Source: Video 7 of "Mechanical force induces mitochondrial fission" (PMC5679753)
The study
The authors apply mechanical stimuli to mitochondria in cultured human cells and film how the mitochondria respond. Here the stimulus is a round atomic force microscope (AFM) tip (sphere 2 µm across, force set at 15 nN) pressed on the flat cell periphery.

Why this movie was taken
It repeats the AFM experiment in U2OS cells given a virus encoding shRNA against DRP1, a GTPase of the mitochondrial division machinery; a companion movie shows control shRNA. Red (OMM) is mCherry-FIS1TM, on the outer mitochondrial membrane. Green (Matrix) is the mitochondrial matrix, stained with Mitotracker Deep Red; the tip itself glows slightly in this channel. Left: merged view. Right: the boxed area in each channel, inverted (dark = signal). The file appears to join several examples, each with its own clock in seconds; force is applied at 0 s. A red ring marks force application and a green ring tip retraction ('Force release'). Any arrowheads are the authors' marks. Scale bar 2 µm.

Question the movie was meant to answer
What happens to the shape and continuity of mitochondria under the tip, during pressing and after release, when DRP1 is depleted?

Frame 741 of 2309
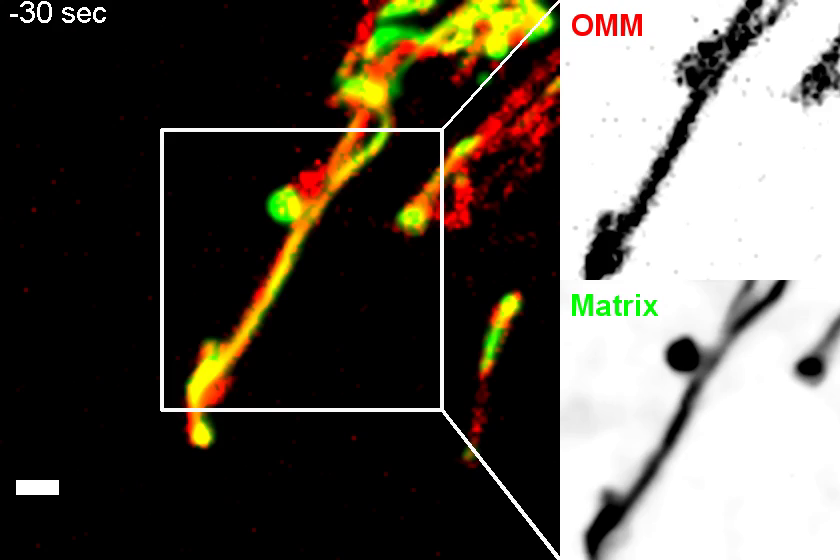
These are mitochondria in the thin periphery of a U2OS cell. Each is a double-membrane tubule, with FIS1TM marking the outer membrane and Mitotracker the matrix enclosed by the inner membrane. Mitochondria normally balance fusion with division. In division, DRP1 is recruited from the cytosol by outer-membrane receptors, assembles into rings and uses GTP hydrolysis to constrict the tubule, often where ER and actin have already narrowed it. In other work, mechanical force triggers division that drops sharply when DRP1 is knocked down (PMC10998583). Here shRNA has depleted DRP1, so the coming press asks whether a squeezed tubule can still be severed, or only thins and recovers.

Thirty seconds before force, one tubule extends well over 10 µm from the denser network, and both outer membrane and matrix run unbroken through the boxed region. Such length is what impaired division would give, though this frame cannot measure the knockdown. The tubule already swells toward its free end, which carries a matrix-rich terminal knob, so pooled matrix there is not by itself a product of force. A round, matrix-rich body sits against its side, and a neighbouring mitochondrion ends in a similar knob. They resemble the bulbs known from DRP1-deficient cells. Each has FIS1TM signal, which the tip would lack; in the first it is offset from the matrix, perhaps from movement between channel exposures. No ring marks contact, so this is the unpressed baseline.

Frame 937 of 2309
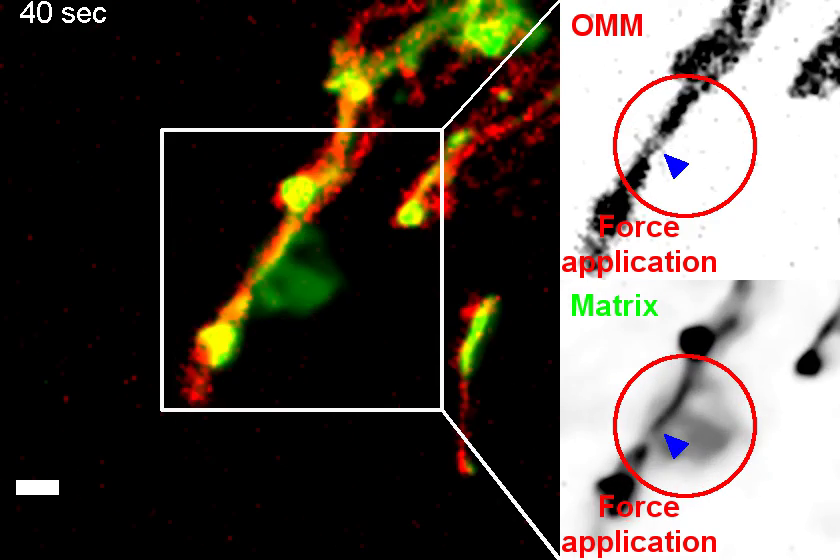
The pressed tubule has thinned and its matrix has redistributed, but the outer membrane does not show a clear break. FIS1TM was weakest under the tip at 0–20 s and then partly recovered, so the outer membrane responded at contact. The matrix was still a broad, continuous strand beside the glowing tip at 20 s; by 40 s it is a thin thread that fades at the arrowhead, while FIS1TM spans that point. Part of this fading is not local, because the tip's glow and an unpressed neighbour's stalk dim over the same 20 s, so the matrix signal alone cannot time the narrowing.

The redistribution beyond the tip is local. The distal swelling present at rest has rounded into a bulb, and the terminal knob, matrix-rich before force, has emptied to leave outer membrane with little matrix. Probably compression and membrane tension push contents along the tubule, a passive pearling that needs no DRP1; in other cells matrix constriction with bulging occurs even without DRP1 (PMC5472732). Residual DRP1 could contribute, and local defocus under the tip could exaggerate the dimming.

The round body noted earlier persists, now in line with the tubule.

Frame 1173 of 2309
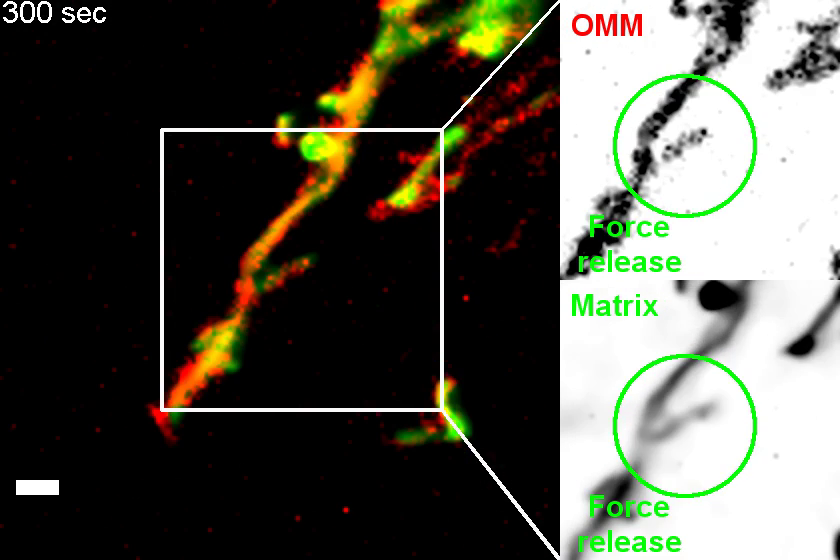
The squeezed tubule has survived five minutes of pressing without being severed, but its neck has not refilled. FIS1TM still runs through the pressed site at release. The matrix there stays thin and weak for most of the press. It looks thick at 160–170 s only while the tip's glow and an unpressed neighbour brighten with it, and it is thin again by 180–190 s. A continuous but slender matrix strand crosses the site at 230–280 s, and at release the matrix is weakest just distal to the bend. So the inner compartment probably remained narrowed yet joined, a constriction that, with little DRP1, does not proceed to scission; one tubule cannot prove the cause.

The distal end reorganises meanwhile. Between about 130 and 200 s matrix splits into the bulb and a second pool at the tubule's end, with a matrix-poor gap between them where FIS1TM is weak but present. The bulb also sends out a thin process, longest near 190 s, that has withdrawn by 290 s, when the two pools have rejoined as an elongated swelling. Matrix therefore gathers and disperses reversibly without division.

Another thin process carrying both markers appeared beside the tip by 90–100 s and now meets the tubule at its bend. Matrix seems to join there but FIS1TM leaves a small gap, so it may be a drawn-out branch or a separate mitochondrion. The round bulb has shifted about 2 µm toward the network, and an unpressed neighbour has bent, so the organelles remain mobile.

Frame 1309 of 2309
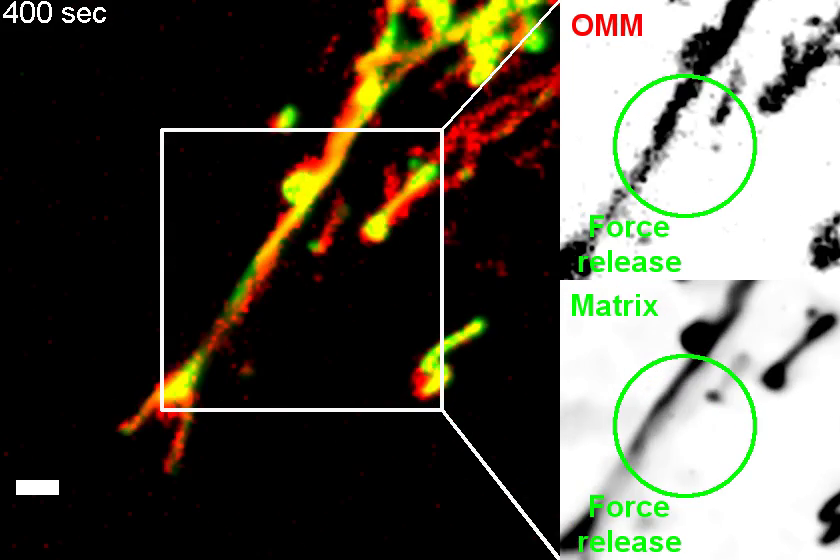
With the load gone, the tubule straightens and stays in one piece rather than breaking late. Its bend is lost between 320 and 360 s, and by 400 s FIS1TM spans the pressed site. Just distal to that site, a thin stretch still has patchy outer membrane and faint matrix, so the narrowing has not fully recovered. The distal swelling has moved more than 2 µm outward, and the end beyond it has opened into two prongs. Pulling on this end, perhaps by microtubule motors, could straighten and thin the tubule. The bulb and a neighbouring knob move the same way by about 2 µm, so slow cytoplasmic relaxation after tip retraction could also contribute.

The side process met the tubule in both markers at 320 s, but by 400 s it is shorter, nearly parallel and clearly separate. A branch may have detached, perhaps through residual DRP1, or an independent mitochondrion may simply have slid away; these images cannot distinguish them. The main tubule still fits failed scission under DRP1 depletion.

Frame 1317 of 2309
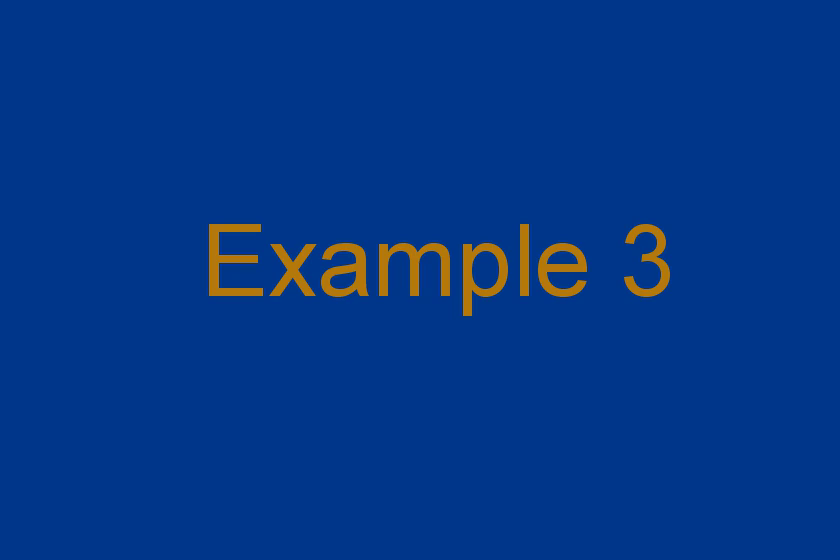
No mitochondria are visible here: a title card for Example 3 ends the record of this tubule, so nothing biological can be read between the two frames. The tubule was last seen at 400 s, after the tip had been withdrawn, still joined across the pressed site but with a thin, matrix-poor stretch just distal to it. Whether that stretch would later have refilled, stayed narrow or finally parted is therefore unknown. Survival to that point fits constriction without scission when DRP1 is scarce, but does not show that division was permanently blocked.

The next example should be a separate test with its own clock, so its mitochondria cannot be treated as a later state of this one. If another squeezed tubule also thins yet keeps its outer membrane and matrix continuous, the case for DRP1 being needed to complete force-induced division grows stronger. A clean break would suggest residual DRP1 or direct mechanical rupture.

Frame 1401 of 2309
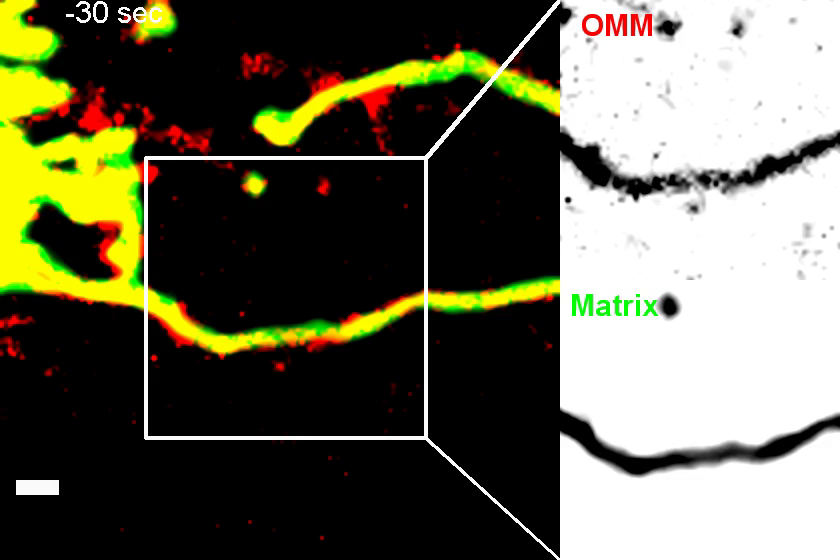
A new example opens at rest, with mitochondria again long, as expected when DRP1 is scarce, although length alone cannot measure the knockdown. One tubule leaves the dense network and runs nearly 20 µm before exiting the view, with FIS1TM and matrix both continuous through the boxed region. Thirty seconds before force, with no ring, the tubule is unpressed.

This tubule is not uniform even now: its middle stretch has somewhat fainter matrix and more granular FIS1TM than its flanks. It may be slightly thinner or farther from focus there, so later dimming must be judged against this baseline.

A separate round body about 1 µm across carries both markers, so it is probably a small mitochondrion rather than the 2 µm tip. It could come from residual division or predate the knockdown. Patches with FIS1TM but no matrix may be outer-membrane-derived vesicles or the tail-anchored reporter in other membranes, such as ER, so stray FIS1TM alone should not be read as mitochondrial continuity.

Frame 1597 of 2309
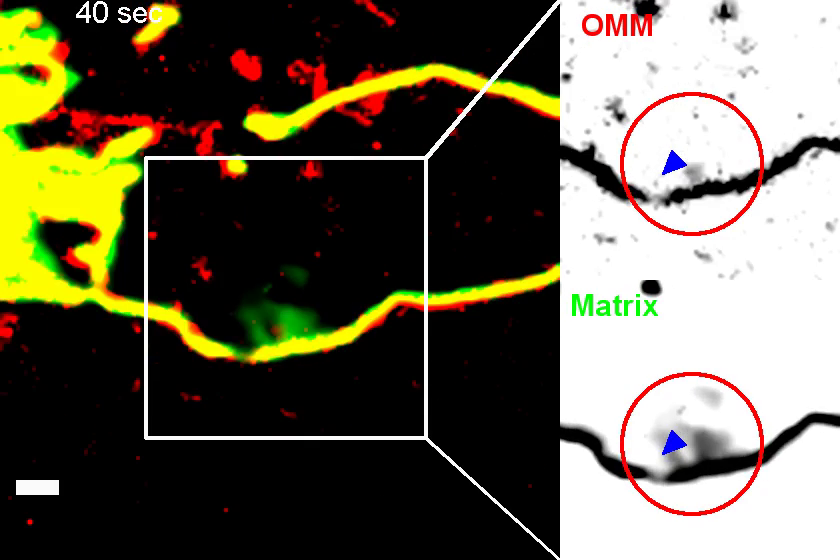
Pressing the tip beside this tubule produces a local constriction without a proven break. The response begins at contact: at 0 s both markers dim over a stretch roughly the tip's width. By 40 s the weak zone has shrunk to a short neck at the arrowhead, flanked by dense membrane and matrix. FIS1TM nearly disappears there, but a thinner matrix strand still crosses, so the inner compartment probably remains joined. Compression and membrane tension probably push contents into the flanks, without requiring DRP1, though local defocus may deepen the dimming.

The faint matrix I noted in the middle stretch at rest had largely evened out by 10 s before force, so it was transient and does not explain this neck. The tubule also looks slimmer away from the tip, but so does its unpressed neighbour, so that thinning is not specific to contact. The small round body stays clear of the tip's glow, supporting its identity as a separate mitochondrion.

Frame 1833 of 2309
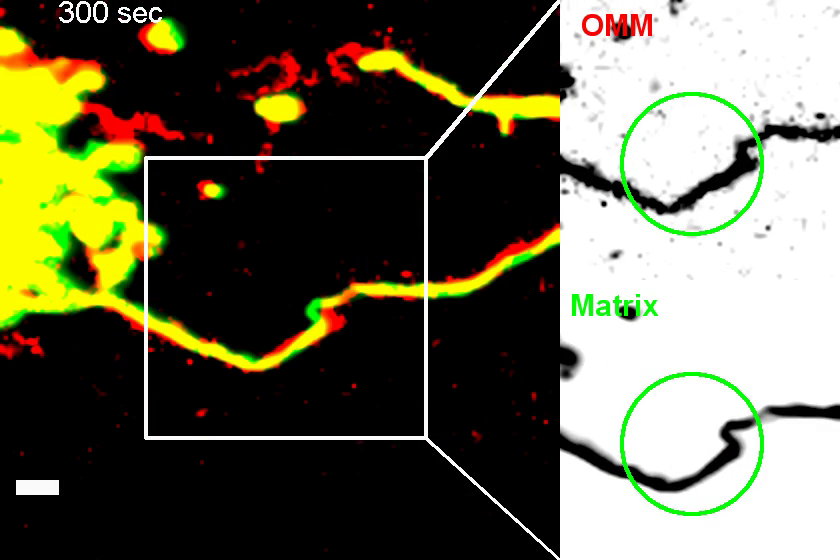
The tubule reverses its constriction while still under load and reaches release without being cut. Both markers refill the 40 s neck by 50–60 s, and both stay continuous there to 290 s. Such early recovery argues that the membranes never sealed; probably contents flowed back as tension or pressure evened out. With little DRP1, narrowing apparently did not proceed to scission.

Later the tubule bends into a sharper V beside the tip and a step forms farther out. At release this step folds into an S, perhaps as slack is freed by tip withdrawal. The markers separate at the fold, probably from movement between exposures, so the weaker matrix just distal to it is not evidence of a break.

Away from the tip, an unpressed neighbour loses its terminal bulb. At 260 s a tapered strand of matrix still joins the bulb to the tubule; by 270 s a matrix gap of about 1 µm separates them, and it widens to about 3 µm by 300 s as the tubule's end draws back. This looks like division: the bulb stays in place, and the short rod near the network at 230 s is back at the network's edge by 270 s, so it did not supply it. Residual DRP1 could have made the cut, or tension could have parted the thin link; a loose bulb touching the end is less likely, given the taper. FIS1TM-positive membrane without matrix lies across the site, so the outer membrane's last contact cannot be timed. Scission is thus not abolished in this cell, although the pressed tubule stays whole.

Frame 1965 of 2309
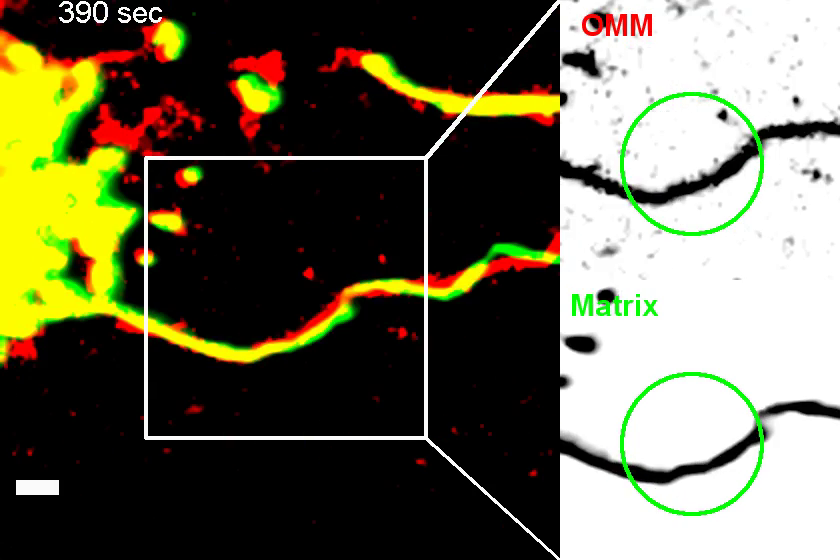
Ninety seconds after release, the tubule is still whole, and its remaining changes are in bending rather than calibre. FIS1TM and matrix both run through the formerly pressed stretch. The sharp V relaxes into a shallow curve, while the step beyond it opens by 320 s, sharpens again by 360 s and eases by 390 s. Matrix at the step dims when it is tightly folded and largely returns when it opens, which supports my reading that the weak spot was not a break. A new kink grows farther out, so slack is probably shifting along the tubule as motors and cytoplasmic flow push and pull on it.

At the network's edge, a knob present at 320 s is no longer distinct at 360 s, and by 380 s two small bodies carrying both markers lie free nearby. They probably slid out of the crowded network, since similar bodies left the same edge around 200 s and had returned to it by 270 s, though residual DRP1-driven division remains possible. The neighbour's detached bulb stays apart from its tubule, so that separation lasts. Both lie away from the pressed site, where constriction again reversed without scission.

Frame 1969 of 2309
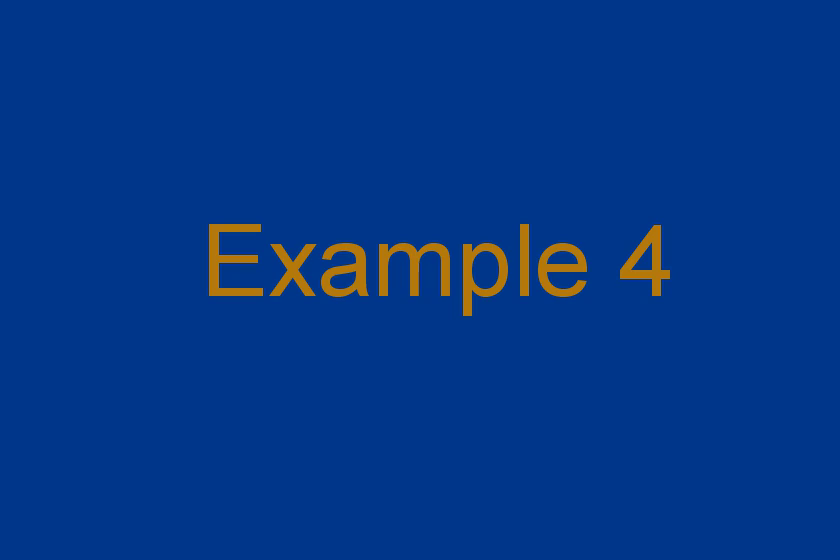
No mitochondria are visible here: the title card for Example 4 ends the record of this tubule, so its fate after 390 s is unknown. It was last seen in one piece, with both markers running through the formerly pressed stretch. At the step just beyond, matrix narrowed to a faint link while FIS1TM stayed continuous, which fits a fold in an intact tubule but cannot show that matrix contents still exchange across it.

The two tubules followed so far recovered differently: one kept a thin, matrix-poor stretch after release, whereas this one refilled within a minute under load. Neither parted at the tip, so under DRP1 depletion the shared result is failure to complete scission there, while the extent of constriction and speed of recovery probably depend on local tension and tip placement. An unpressed neighbour did lose its bulb, so these cells are not wholly unable to divide mitochondria. In the companion control-shRNA movie, the pressed tubule in each of the six examples parts 20–100 s after contact; chosen examples cannot give a frequency, but they show the usual end point. The next example should be read as an independent test.

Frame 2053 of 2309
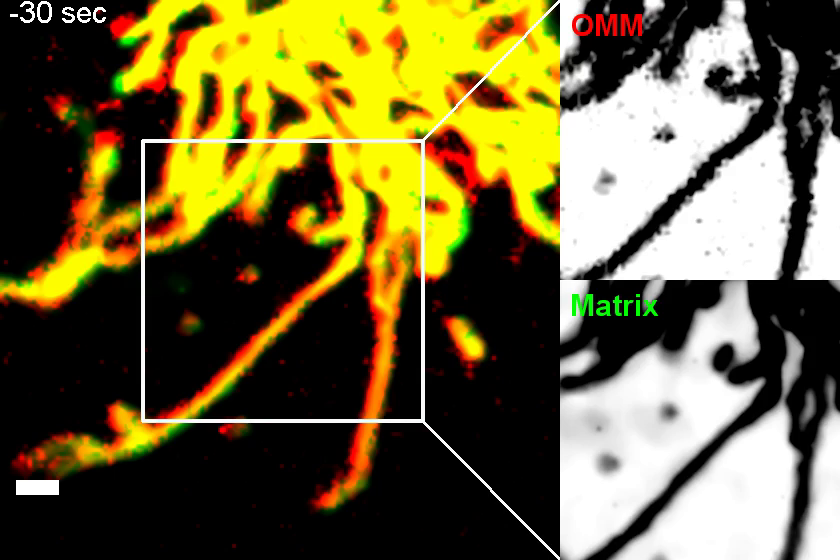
A fourth cell sits at rest 30 s before force, giving an independent baseline with two long, unbroken candidates for the press. From a dense, interconnected network, one tubule runs obliquely outward for almost 20 µm and another for more than 10 µm. FIS1TM and matrix are both continuous along each through the boxed region. Such long tubules again fit scarce DRP1, and the oblique one is fairly even in calibre, so a new neck should be easy to recognise.

Two features need caution later. The matrix of the second tubule splits into two strands near the network, so it is either branched there or two mitochondria lying together. A short, curled branch with a rounded, matrix-rich end lies beside the oblique tubule's base, so bulbs can exist without pressing. Small, faint bodies nearby carry both markers and are probably mitochondrial fragments or vesicles rather than tip glow, so fragments seen later are not necessarily products of force.

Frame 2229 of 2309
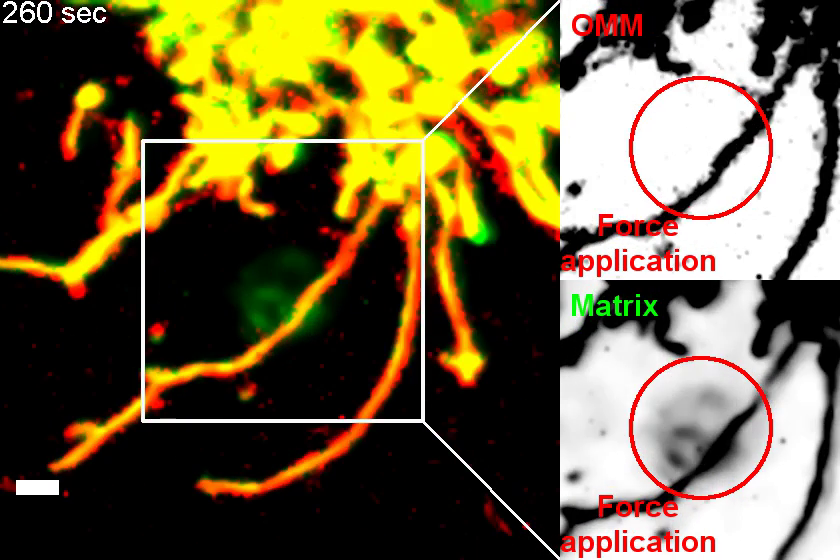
The oblique tubule withstands pressing without a lasting neck. FIS1TM turns faint and granular under the tip at contact, stays so to about 40 s, and is full again by 50–60 s; over that time the tubule's far end and the unpressed long neighbour keep their signal. Tip glow hides the matrix, but from 70 s both markers cross the site, and they still do at 260 s under load. Slight blur was already present before contact, when FIS1TM there was even, so defocus alone does not explain the local dip. The tubule was probably flattened briefly and recovered, but with its matrix unreadable during the dip this is weaker evidence for blocked scission than the clear necks seen earlier. Matrix looks fuller at the tip's edge and paler toward the network, but the glow exaggerates that contrast.

Instead the tubule bends: by 210 s an angle forms just beyond the tip. The unpressed long neighbour also curves, its end sweeping more than 5 µm, so motors or cytoplasmic flow may act on both. Beyond it, a free rod meets an extending tubule end to end by about 160 s, and from 190 s it lies folded back beside the tubule's end. This could be fusion, which does not require DRP1, but the folding back fits two mitochondria in contact equally well.

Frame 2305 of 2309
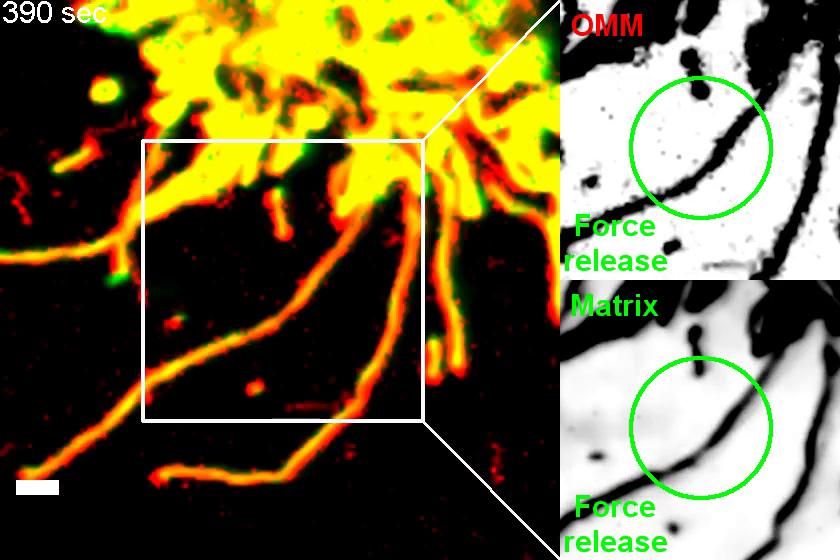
The pressed tubule leaves the experiment whole, and its response to release is straightening. As soon as the tip's glow is gone, at 300 s, the matrix bulge noted at its edge is gone too, so much of that bulge was probably glow. Both markers cross the site at 300 s and are even along it by 390 s. The angle beyond the tip eases over about 50 s into a shallow curve, fitting gradual relaxation of the membrane and surrounding cytoskeleton. Meanwhile the unpressed neighbour kinks more sharply, so bending is not specific to force.

Separation does occur away from the tip. A process at the network's edge is a free rod by 380 s, and a bulb parts from its stalk between 370 and 380 s. The rod that met a tubule end earlier lies parallel to it at 340–370 s and is clear of it by 380–390 s, so it was more likely in contact than fused. Residual DRP1 or pulling by motors could sever the bulb's link and free the process, unless these too were separate mitochondria in contact. So knockdown may not abolish division, but none of the three pressed tubules followed here parted at the tip.

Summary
Mitochondrial tubules balance fusion with division, in which DRP1 assembles around narrowed sites and completes constriction. The file holds four examples of pressed tubules with DRP1 depleted; the notes follow the last three (frame 741 onward).

In Example 1, before the notes begin, an isolated tubule bent around the tip and both markers thinned sharply at contact. It regained signal unevenly over the 290 s of pressing, and was whole and even at 390 s. In Example 2, matrix thinned to a thread by 40 s and stayed weak to release; beyond the tip it gathered, split into two pools and rejoined. The tubule straightened by 360 s, but a thin, matrix-poor stretch remained at 400 s. In Example 3, both markers dimmed at contact, a short neck formed by 40 s and refilled by 50–60 s, and the tubule was whole at 390 s. In Example 4, FIS1TM dipped under the tip for about 40 s, then recovered; the tubule bent, and straightened after release.

Probably compression and membrane tension displaced contents, and the compartments never sealed. Unpressed mitochondria also moved and bent, and some parted.

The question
Under the tip, DRP1-depleted mitochondria narrow locally or bend, and none of the four was seen to be cut during pressing or after release. Clear constriction appears in Examples 1 to 3 (frames 181, 937 and 1597); Example 4 (frame 2229) is weaker because tip glow hides the matrix. Continuity after release shows in frames 649, 1309, 1965 and 2305, with incomplete recovery in 1309.

The companion control-shRNA movie supplies the contrast: pressed tubules in all six examples part 20–100 s after contact, whereas these survive about 300 s of pressing. Both sets are chosen examples, so they show different outcomes, not frequencies. In other work, DRP1 knockdown cut the rate of fission triggered by motor pulling about fivefold, and long mitochondria with working DRP1 still divided (PMC10998583), so length alone is an unlikely explanation.

The movie answers clearly for visible shape and partly for continuity: signal crossing a neck does not prove that contents still exchange, recording stops at 390–400 s, and the knockdown level is not shown.

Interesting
First, recovery under constant load varied: 10–20 s after the clear neck in Example 3, gradual in Example 1, and little matrix refilling in Example 2, where an apparent return at 160–170 s was a brightening of the whole channel. Local tension or tip placement may decide. I am fairly sure of the difference, less of its cause. Photoactivated matrix GFP would test flow through the neck; a membrane-tension probe and actin disruption would test relaxation.

Second, the two compartments dimmed differently: matrix faded most in the Example 2 neck (frame 937), FIS1TM in the Example 3 neck (frame 1597). Elsewhere, the matrix compartment can constrict reversibly with little outer-membrane change, more so when DRP1 is inhibited (PMC5472732), and tension can pull out matrix-free tubules (PMC10998583). Confidence is low here, because focus and exposure timing matter; simultaneous super-resolution imaging with an inner-membrane marker, or correlative electron microscopy, could decide.

Third, an unpressed neighbour in Example 3 lost its terminal bulb between 260 and 270 s, leaving a gap that widened to about 3 µm by 300 s, and a bulb parted from its stalk in Example 4 by 380 s. I am fairly sure the first is a true separation. Residual DRP1 may have cut these links, or tension may have parted them without it; the authors also mark a DRP1-independent fission in their DRP1-knockout movie. Small bodies that left and rejoined the network's edge were probably separate mitochondria. DRP1-knockout cells, microtubule depolymerisation and photoactivation before separation would help.

